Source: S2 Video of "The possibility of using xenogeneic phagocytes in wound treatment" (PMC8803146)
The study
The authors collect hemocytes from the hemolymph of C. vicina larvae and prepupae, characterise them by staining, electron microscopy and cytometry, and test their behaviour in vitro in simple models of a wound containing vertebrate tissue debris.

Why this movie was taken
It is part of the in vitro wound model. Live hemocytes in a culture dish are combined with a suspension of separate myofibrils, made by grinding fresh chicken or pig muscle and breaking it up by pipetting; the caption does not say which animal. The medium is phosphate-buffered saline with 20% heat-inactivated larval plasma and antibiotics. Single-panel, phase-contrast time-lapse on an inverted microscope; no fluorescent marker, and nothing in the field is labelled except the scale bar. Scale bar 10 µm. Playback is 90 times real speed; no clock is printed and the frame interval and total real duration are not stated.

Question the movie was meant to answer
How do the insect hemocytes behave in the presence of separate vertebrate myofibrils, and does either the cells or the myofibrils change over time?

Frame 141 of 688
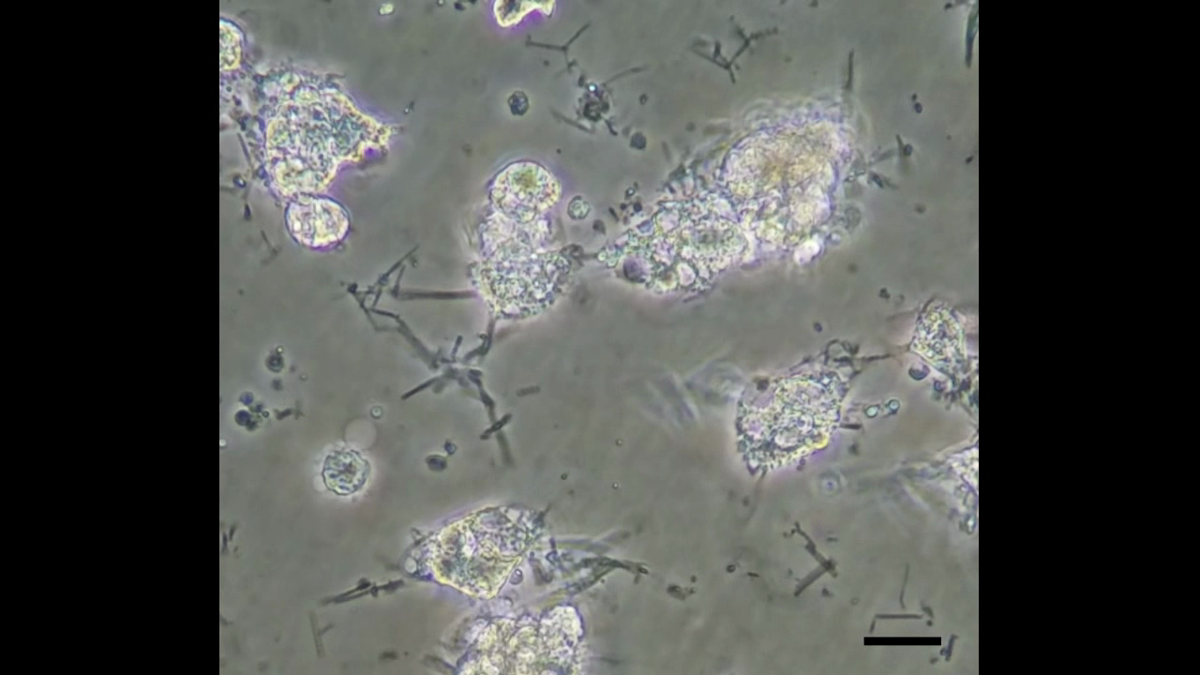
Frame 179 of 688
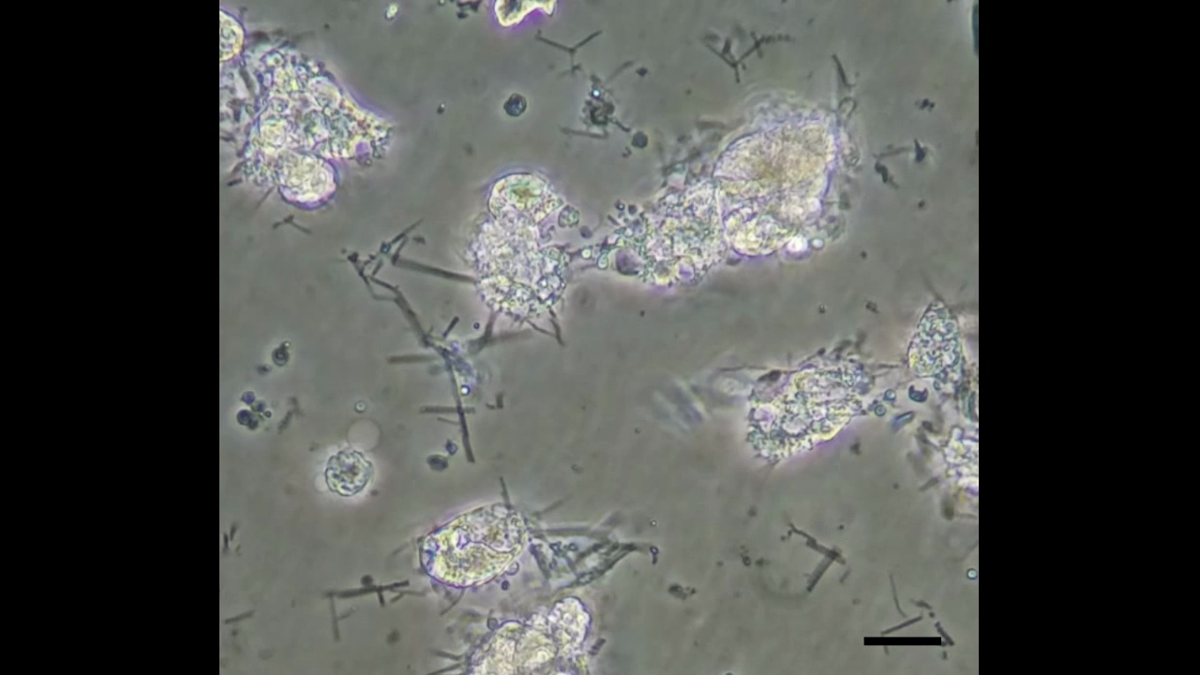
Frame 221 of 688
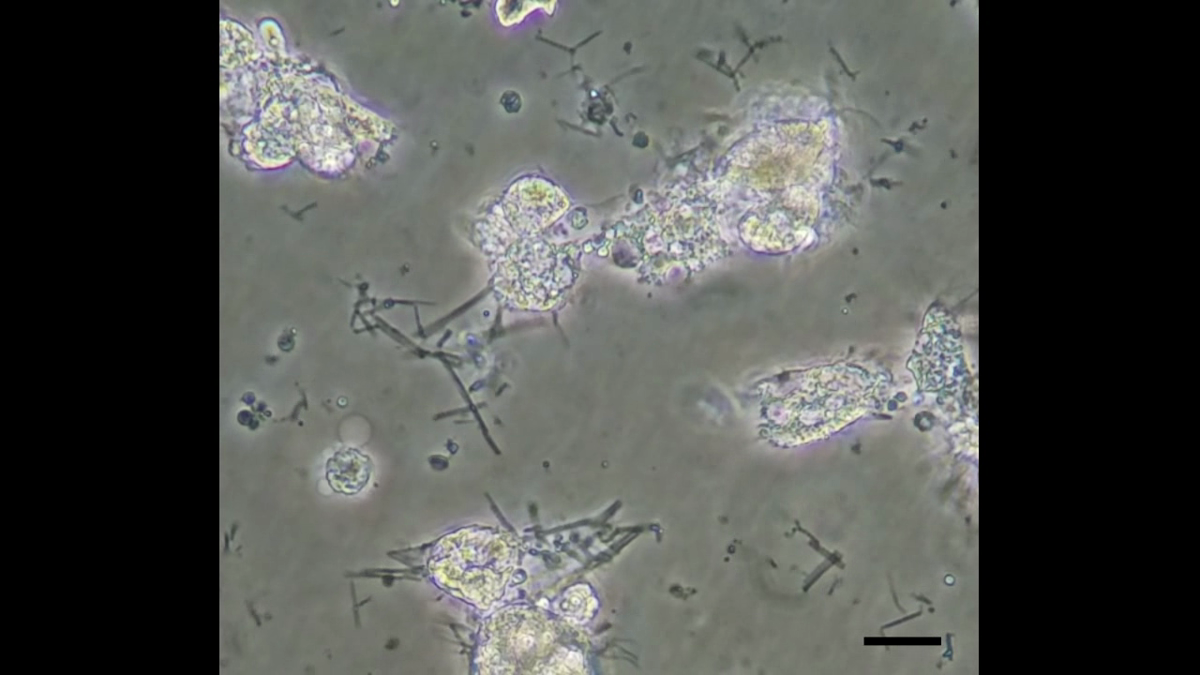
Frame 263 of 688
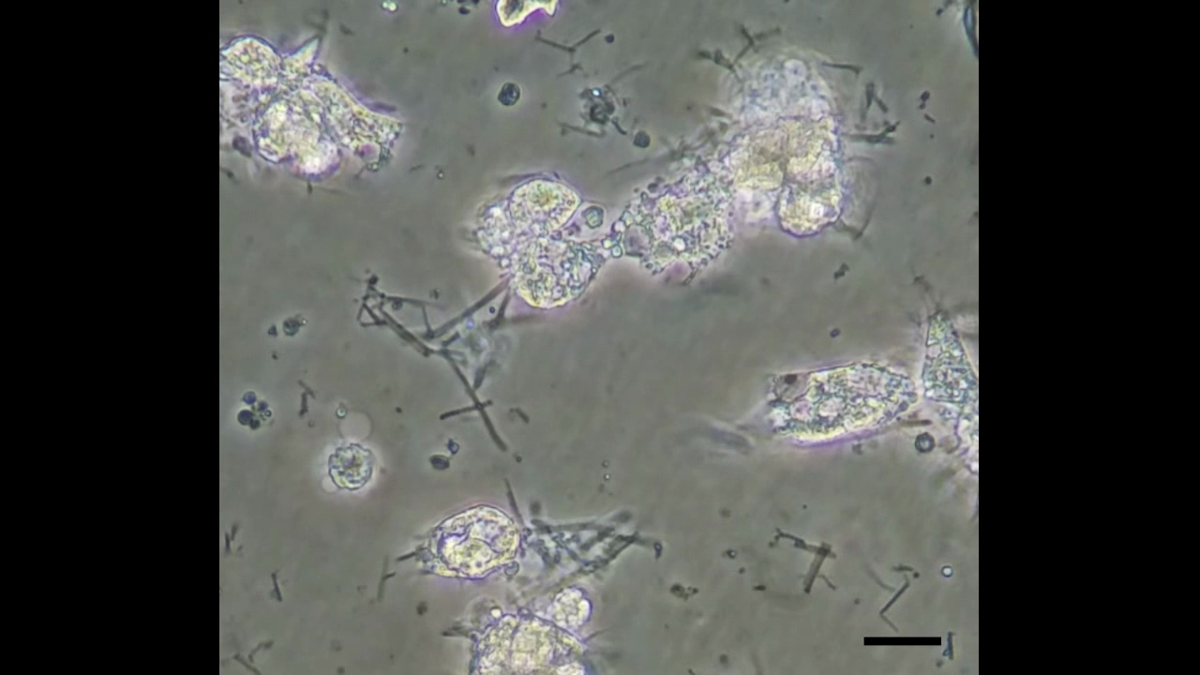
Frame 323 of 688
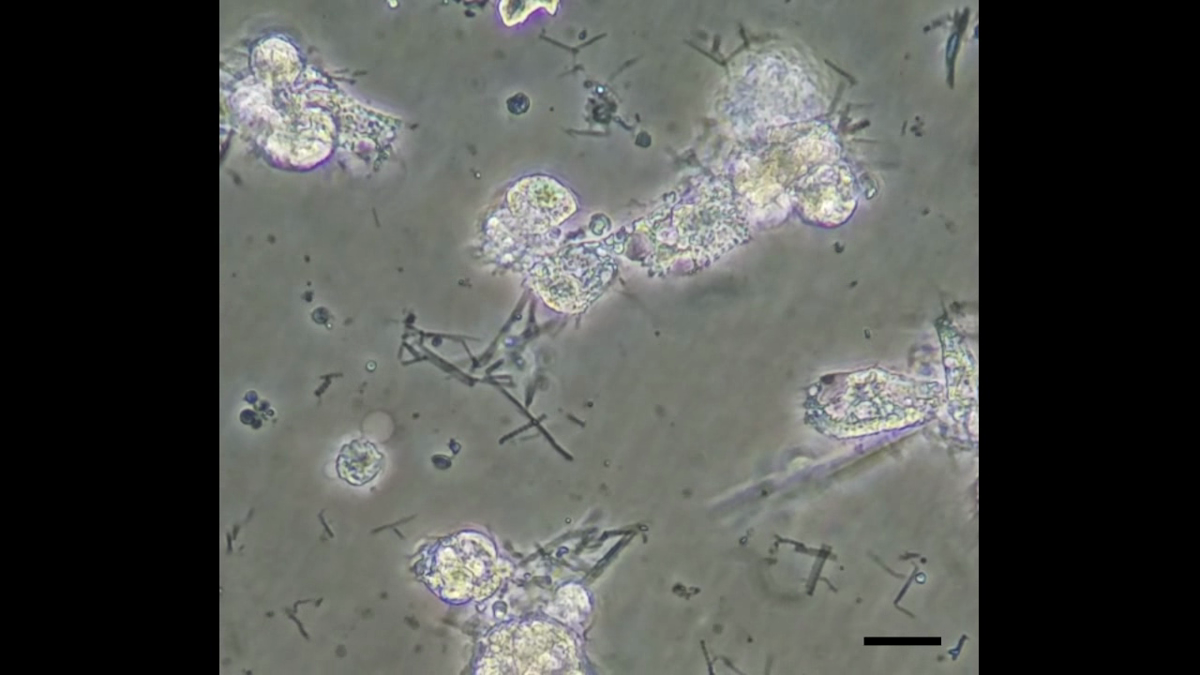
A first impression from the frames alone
Translucent web-like material lies between held rods, outside any obvious cell body. Seen: a hazy, low-contrast patch sits among the rods of the middle network from about 138, where it is not evident in the early frames. A similar mesh spans the sheaf beside the oval cell from about 177. The rods move as jointed units, so something may link them. Known: fly larvae have clotting proteins, and Calliphora has thrombocytoids, hemocytes that shed sheets and fragments of cytoplasm during clotting. Inference: this could be coagulum, thrombocytoid cytoplasm, extracellular traps, or only out-of-focus rods. It is a candidate for the unresolved tether.

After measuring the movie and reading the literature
Haze between muscle rods is probably defocused rods
A hazy, web-like patch among muscle rods held by blowfly blood cells is real in the video, but it probably consists largely of muscle rods tipping out of focus, and nothing in the video shows a secreted web.

No z-stack, stain or cell-free myofibril movie exists, so the cause of the haze is inferred. One network in one movie is at issue.

Blowfly phagocytes here gather loose vertebrate myofibrils, seen as dark rods. The first reader saw pale web-like material among held rods at two sites.

At the middle network the patch is real. It becomes conspicuous between frames 145 and 147 as the network tilts. At 149-181 a third or more of its pixels are clearly brighter than background, against under 3% in empty medium. A faint smear was there earlier, at about 37-105. The second site fails as described: resolved rods filled it at frames 1-21, and nothing begins at 177.

The movie supplies its own controls, and both rod groups measured (2 of 2) show that rods alone can look like this. Rods beside the right-hand oval cell go from sharp to translucent bluish haze within about 20 to 60 frames. The upper rods of the sheaf go the other way, from no dark pixels or almost none to 28%.

Within the patch I counted four features. One, the brightest, clearly turns into a plain dark rod at 183-191. A second lies where a dark rod lay two frames before and probably is that rod. The other two, an upper round spot and an outer ring, change between bright and dark but never resolve into rods. Other measurements also go against a pure rod reading: the patch is bluer (20-25) than the first control (10-15) and keeps more dark pixels. Blue did not fall when the second control sharpened, so tint decides nothing.

I put defocused rods as the bulk of the haze at about 75%. A vesicle, droplet or scrap of cell is the main rival, about 18%. Coagulum is unlikely because cells were precipitated and resuspended twice and the plasma was heated and cleared, though living cells could release new clotting factors. DNA traps are untested.

The supposed tether is not shown. Rods already moved together before the haze was conspicuous, and a separate-looking cell correlated with them just as well.

The paper describes S2 only as engulfment of myofibrils. All five figures were viewed; only Fig 5 shows muscle phagocytosis, and it has no such web. The nearest opened paper describes sticky nets made by cricket granulocytes. The other movies cannot test the finding: S1 has no loose rod network and S3 lacks resolution.

Verdict: real as an image feature at one of two sites, probably in large part a focus effect, with half of its counted features unresolved.

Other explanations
1. Vesicle, droplet, cell process or shed cytoplasm among the rods, together with defocused rods or alone: about 18%. For: upper spot and outer ring (2 of 4) stay rounded and unresolved; the patch is bluer than control 1. Against: no shedding event seen; part of the haze does become a rod.
2. Hemolymph coagulum: about 4%. For: medium contains insect plasma, and fly clots take up particles. Against: cells were precipitated and resuspended twice; plasma was heated to 60 °C for 30 min and denatured protein centrifuged out. Heating does not exclude clotting factors released by the living cells.
3. Extracellular DNA trap: about 2%. For: reported in other insect hemocytes. Against: no lysing cell seen at the patch. Unstained, so untested.
4. Splice or compression: about 1%. Against: seen in consecutive stored frames, travels with the network.
The tether: untested. Two rod pairs moved together at 41-105, before the haze was conspicuous (0.55 and 0.61; null at most 0.26), but a separate-looking round cell gave 0.63 and static debris -0.48, so shared motion is not excluded and no linker is shown.

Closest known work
PMC6889498 (opened in passages), nearest to the proposed web: cricket granulocytes in live culture make 'sticky nets' of hairs, pseudopods and extracellular traps. Same: insect hemocytes gathering targets in vitro. Differs: species, pathogens as trigger, nets attributed to identified cells.
PMC2820530 (opened in passages): Drosophila hemolymph transglutaminase joins microbes and zymosan into clot. Differs: hemolymph not heat-treated, stained crosslinks, no muscle.
PMC8699444 (opened in passages): Drosophila suzukii plasmatocyte traps against bacteria or LPS. PMC8643984 (opened in passages): Galleria DNA traps after bacteria.
PMC7023112 (opened): no match for thrombocytoid, Calliphora, Lucilia or Sarcophaga. PMC6646922 (not opened): GFP-tagged Drosophila clot enzymes.
Left as new: nothing shown. A hemocyte web holding muscle rods was not found in print in these searches, but it is not shown here either.

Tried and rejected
Tracking the haze by template matching: scores fell to 0.34-0.47, not used. Joint motion as proof of a tether: a separate-looking cell correlates as well. Blue tint as a marker of defocus or of foreign material: control 2 shows it is neither. Site 2 box series: halo-contaminated, weak. The dark bar near the outer ring at 193-225 as proof that the ring is a rod: rejected, because it looks like a separate drifting rod. Splice or duplicates: rejected. S1 as negative control: no comparable rod network.

